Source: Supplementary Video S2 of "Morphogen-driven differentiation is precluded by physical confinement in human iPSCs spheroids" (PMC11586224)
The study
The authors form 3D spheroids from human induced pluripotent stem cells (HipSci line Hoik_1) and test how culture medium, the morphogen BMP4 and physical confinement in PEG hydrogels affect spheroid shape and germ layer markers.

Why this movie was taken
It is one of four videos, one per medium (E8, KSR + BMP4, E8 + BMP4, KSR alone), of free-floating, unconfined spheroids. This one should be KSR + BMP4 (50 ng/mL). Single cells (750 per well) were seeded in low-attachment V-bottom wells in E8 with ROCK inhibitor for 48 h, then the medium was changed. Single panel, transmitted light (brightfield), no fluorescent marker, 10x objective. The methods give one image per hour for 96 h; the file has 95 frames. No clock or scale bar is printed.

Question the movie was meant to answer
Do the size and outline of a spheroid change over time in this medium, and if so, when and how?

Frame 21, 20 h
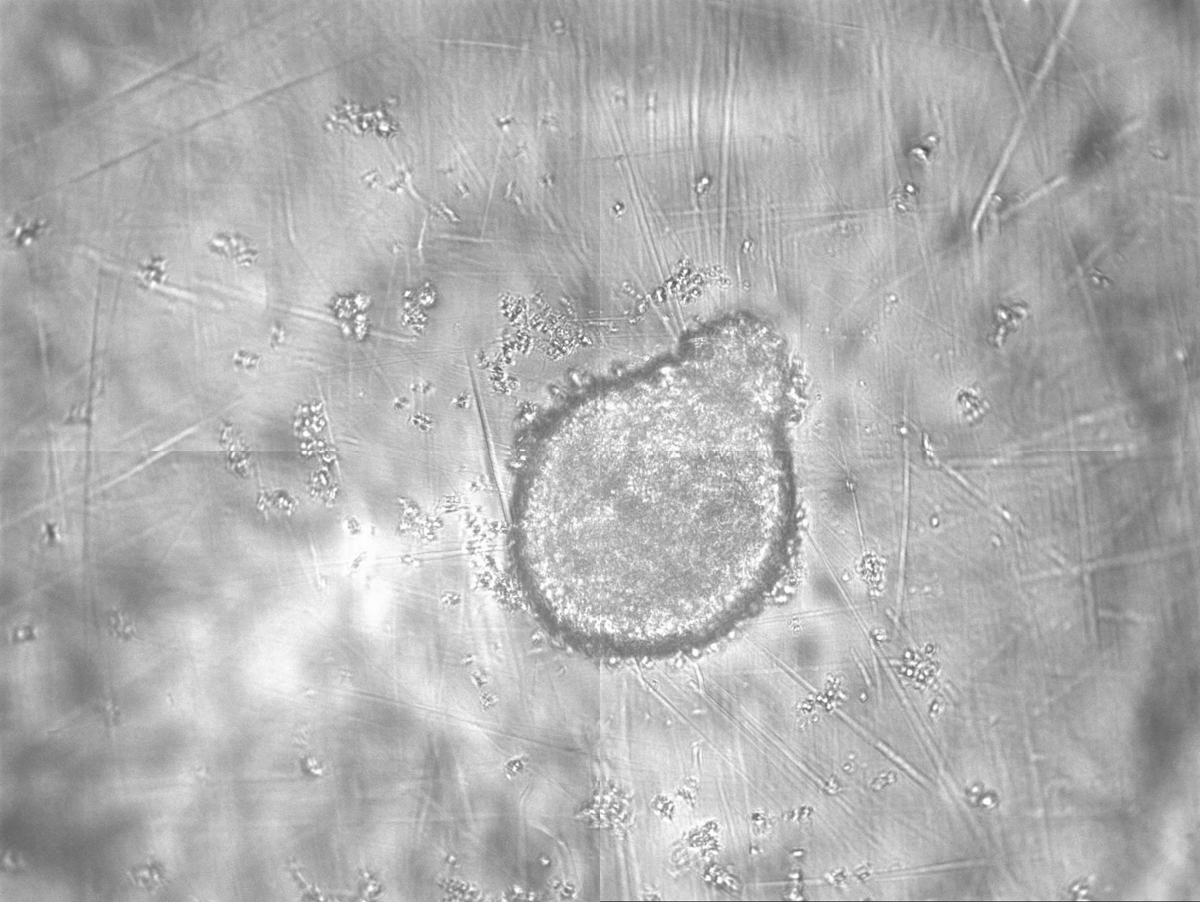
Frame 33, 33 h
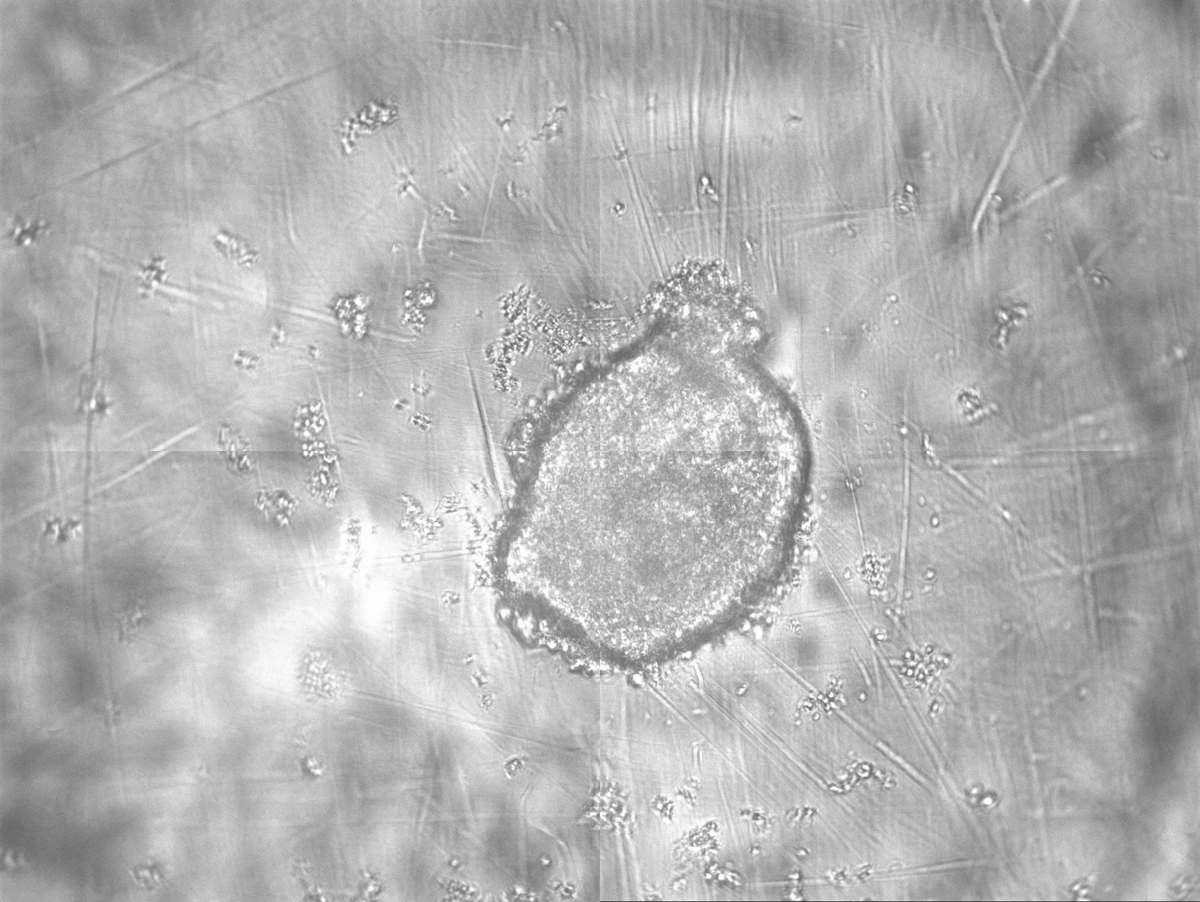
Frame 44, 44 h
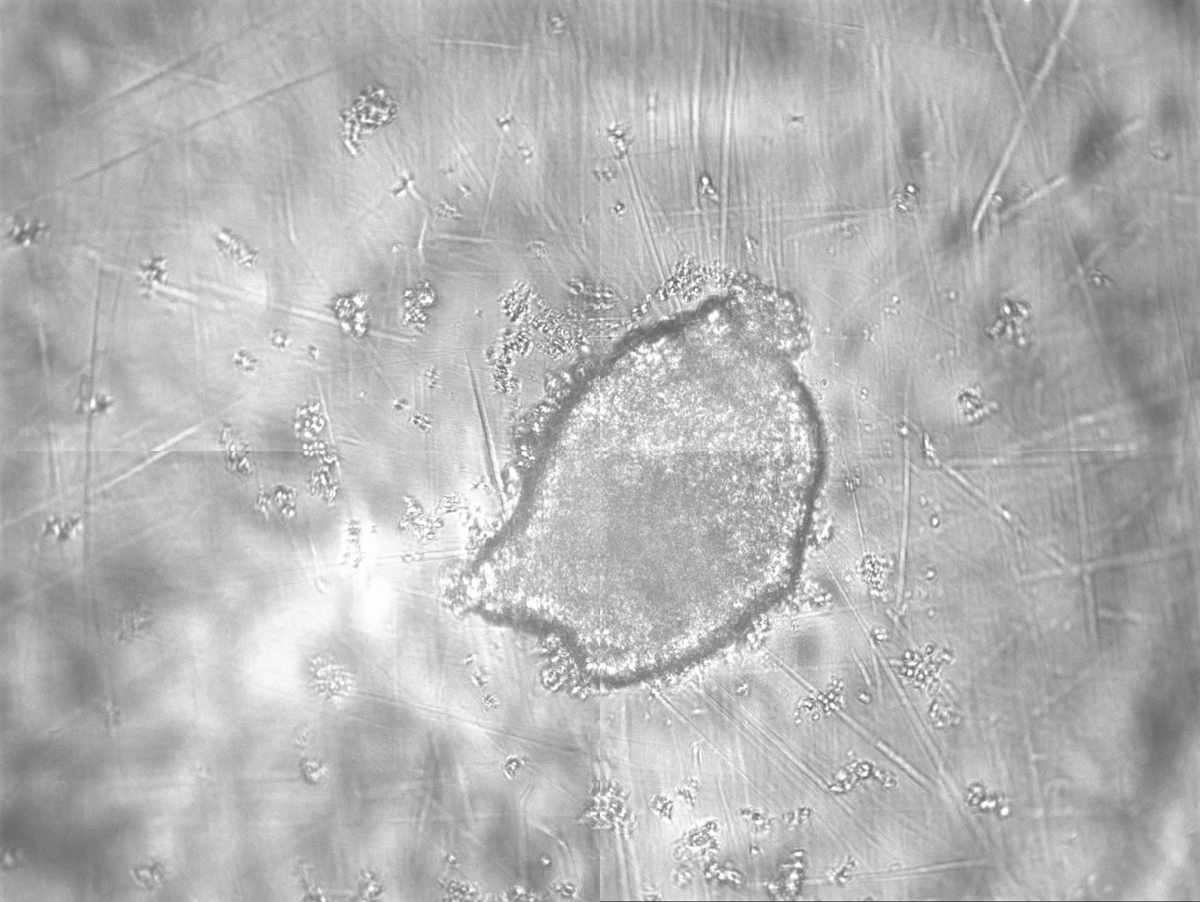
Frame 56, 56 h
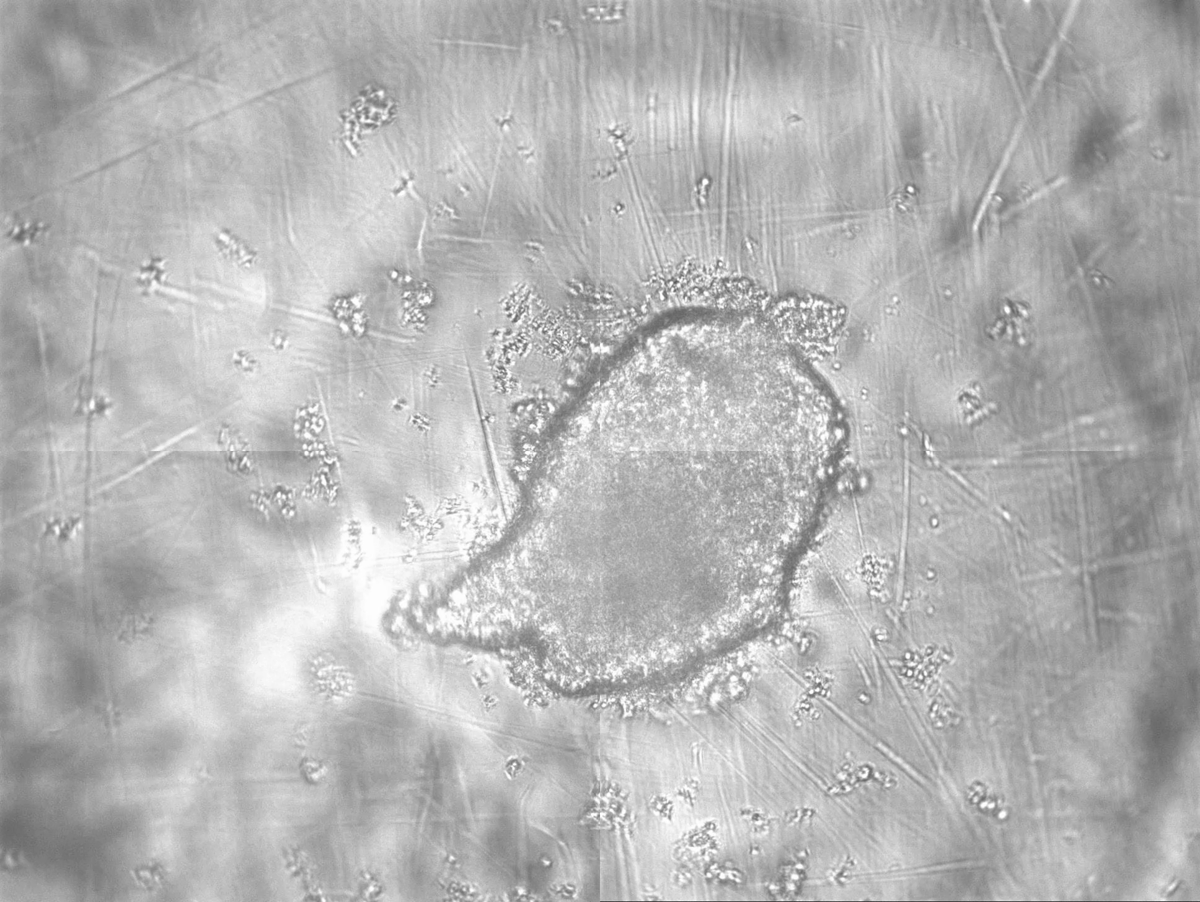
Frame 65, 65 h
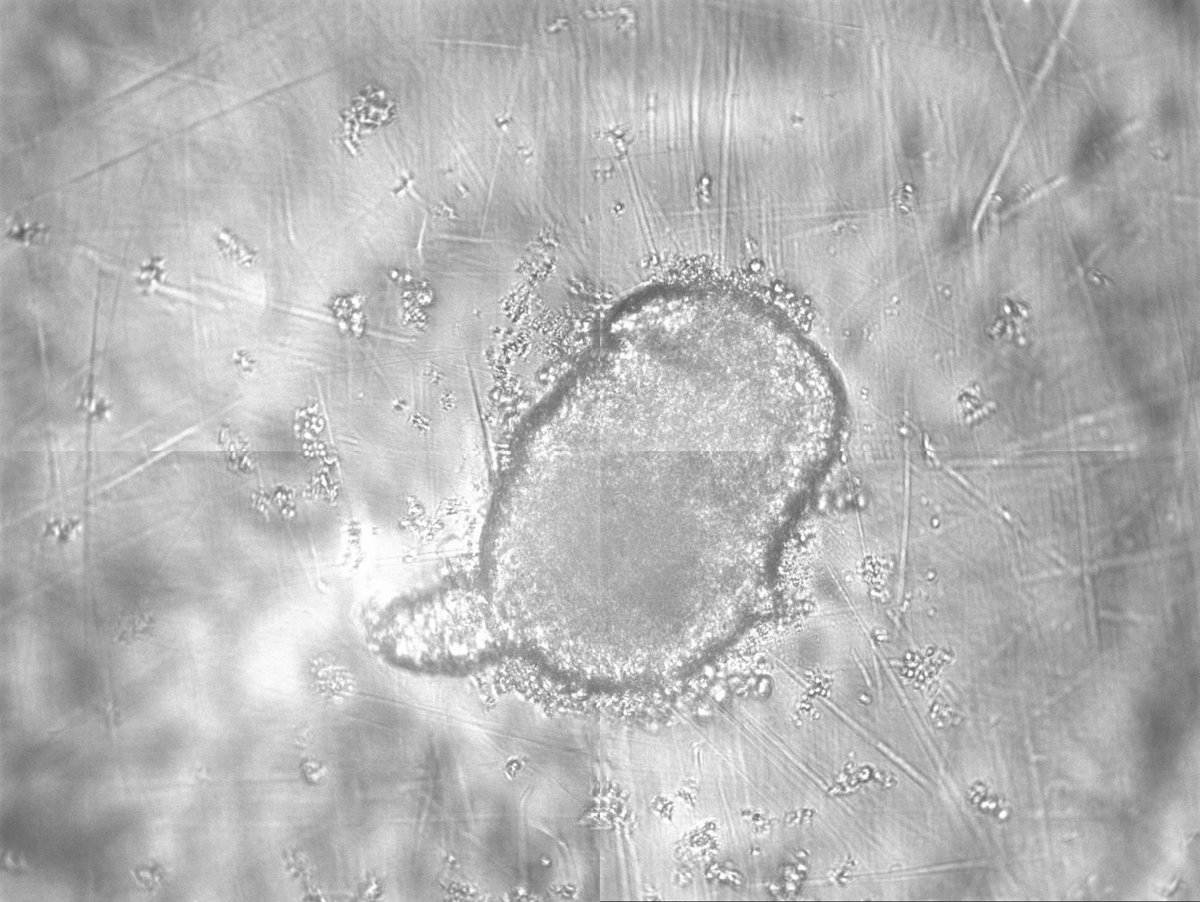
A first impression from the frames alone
The body grows almost only in length at near-constant width, then pinches into two lobes. The frames show the compact body going from nearly round to oval from about 20 h and then to a long, waisted form, while each lobe stays close to the width of the starting ball. Isotropic growth under uniform surface tension should widen the body as well. This implies either a preferred width (cell intercalation, a circumferential tension belt or a limit set by nutrient supply) or growth biased to the ends. Axial elongation is known in gastruloids, but here it occurs without an added WNT agonist, and fate is not reported. Folding or tilting could mimic part of it.

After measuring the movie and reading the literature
Stem-cell ball lengthens at nearly constant width
In medium with BMP4, one ball of human stem cells roughly doubled its length over four days while its width rose by less than a fifth overall, and it then narrowed in the middle into two lobes, a shape change the authors already show although I did not find that they measured the width.

What is missing comes first: no cell was tracked, depth is not visible, and my attempt to map tissue flow failed. The cause of the shape change is therefore untested, and the claim covers one spheroid in one movie, plus one in a still series.

A ball of human pluripotent cells that grows evenly under uniform surface tension should stay round. This one, in KSR+BMP4, does not. I traced its dark rim in all 95 frames, excluding the lower-left bud. Length rose from 269 to 541 px; width rose from 244 to about 294 and ended at 280. Between frames 21 and 83 length grew 44% (40-57% depending on how a loose cap is counted) and width 10%. The observation is largely right, but width is not strictly constant and the lower lobe ends 13-20% wider than the starting ball.

In this movie growth is uneven. From frame 21 to 50 a narrow cap at the upper right is replaced by compact tissue and that end fills out. From frame 50 to 83 length grows 3.8 px/h and width 0.36 px/h. Then the body narrows and the waist reaches 190 px. Body volume, estimated by revolving the outline, is flat after frame 83, but the excluded bud enlarges then, so material may have moved into it.

With the same tracer, E8 and E8+BMP4 spheroids grow isotropically. KSR alone is intermediate: it widens more, yet its length exponent equals that of this movie (0.56), so anisotropy is not specific to BMP4. The full form appears in 0 of 3 control movies. Drift and tile seams are too small to make the waist.

The source paper reports the main event: axial elongation in KSR BMP4, 86% of spheroids elongated. Image S1 shows a second spheroid going from ball to waisted two-lobed body. By eye its width also changes little, but its length rises evenly, which speaks against a general slow-then-fast timing. The authors also report fate markers and EdU: SOX17 at one end, few dividing cells, at the tips. The first reader was wrong that fate is unreported.

Lengthening with a nearly fixed short axis is known in mouse gastruloids and attributed to convergent extension; BMP4-driven elongation of human aggregates is published with a localised source. Rearrangement or sorting, perhaps with tip growth, is my preferred reading at about 55%; tip growth alone and tilting remain open. What is new is a measurement, of a known kind of behaviour.

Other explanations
1. End-biased proliferation as main cause, about 25%. For: EdU at the tips at 90-96 h; in frames 50-83 most apparent growth goes into length. Against: only about a tenth of cells are EdU positive; late body lengthening occurs without apparent body growth.
2. Tilt: an upright body lying down in the V-bottom, or hidden depth change, about 15% as main cause. For: a rod lying down gains length at constant width; the body shifts in the well; no depth data. Against: lengthening is gradual over days, a second spheroid does the same, and confocal images after transfer show real long bodies.
3. Circumferential belt or preferred width, about 5%. For: peripheral F-actin. Against: the same is reported in KSR alone, where the body widens (278 px at frame 19 to 344 at frame 91). A simple nutrient limit on width is disfavoured because an E8 spheroid reaches 592 px, though in another medium.
4. Stitching or segmentation artefact, <2%.
Also possible for frames 83-95 only: transfer of material from the lower lobe into the bud; not tested.

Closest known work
PMC10866519 (passages read), nearest: mouse gastruloids; long axis +52%, short axis -8%, projected area +38% over 5 h; no strong localisation of proliferation; convergent extension with differential adhesion proposed. Same: lengthening at nearly constant width while growing. Differs: mouse, 5 h, cells tracked; here human, BMP4, 96 h, late waist.
PMC12759085 (passages read): BMP4-inducible human cells fused to a human aggregate give elongated structures; length and length/width plotted. Differs: localised source and fused aggregates.
PMC13756060 (opened, only an unrelated passage returned; abstract): mouse gastruloids elongate despite near-complete growth arrest.
PMC4302915, PMC13723424 (abstract only): mouse and human gastruloid elongation.
PMC11586224 (source, opened).
Left as new: width and length numbers for one human BMP4 spheroid.

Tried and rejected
Image-correlation flow inside the body (frames 60, 73, 80, 90), to tell uniform stretch from tip growth: median peak correlation about 0.30, displacement near zero; no result. Seam-made waist: rejected. Lower lobe as fixed landmark: rejected, both ends move. Absolute micrometres: not used, no scale bar in the movie. General three-phase timing: dropped, Image S1 does not show it. 'No growth while pinching': dropped, the bud was excluded. First control run gave no output, redone. Scaling fits in controls use frames 13 on because the E8 frame 1 trace is poor; some KSR traces catch the bud or cut the body, so 0.56/0.26 is approximate. Searches found no paper stating width-preserving elongation of BMP4-treated human spheroids, but they match titles and abstracts only.

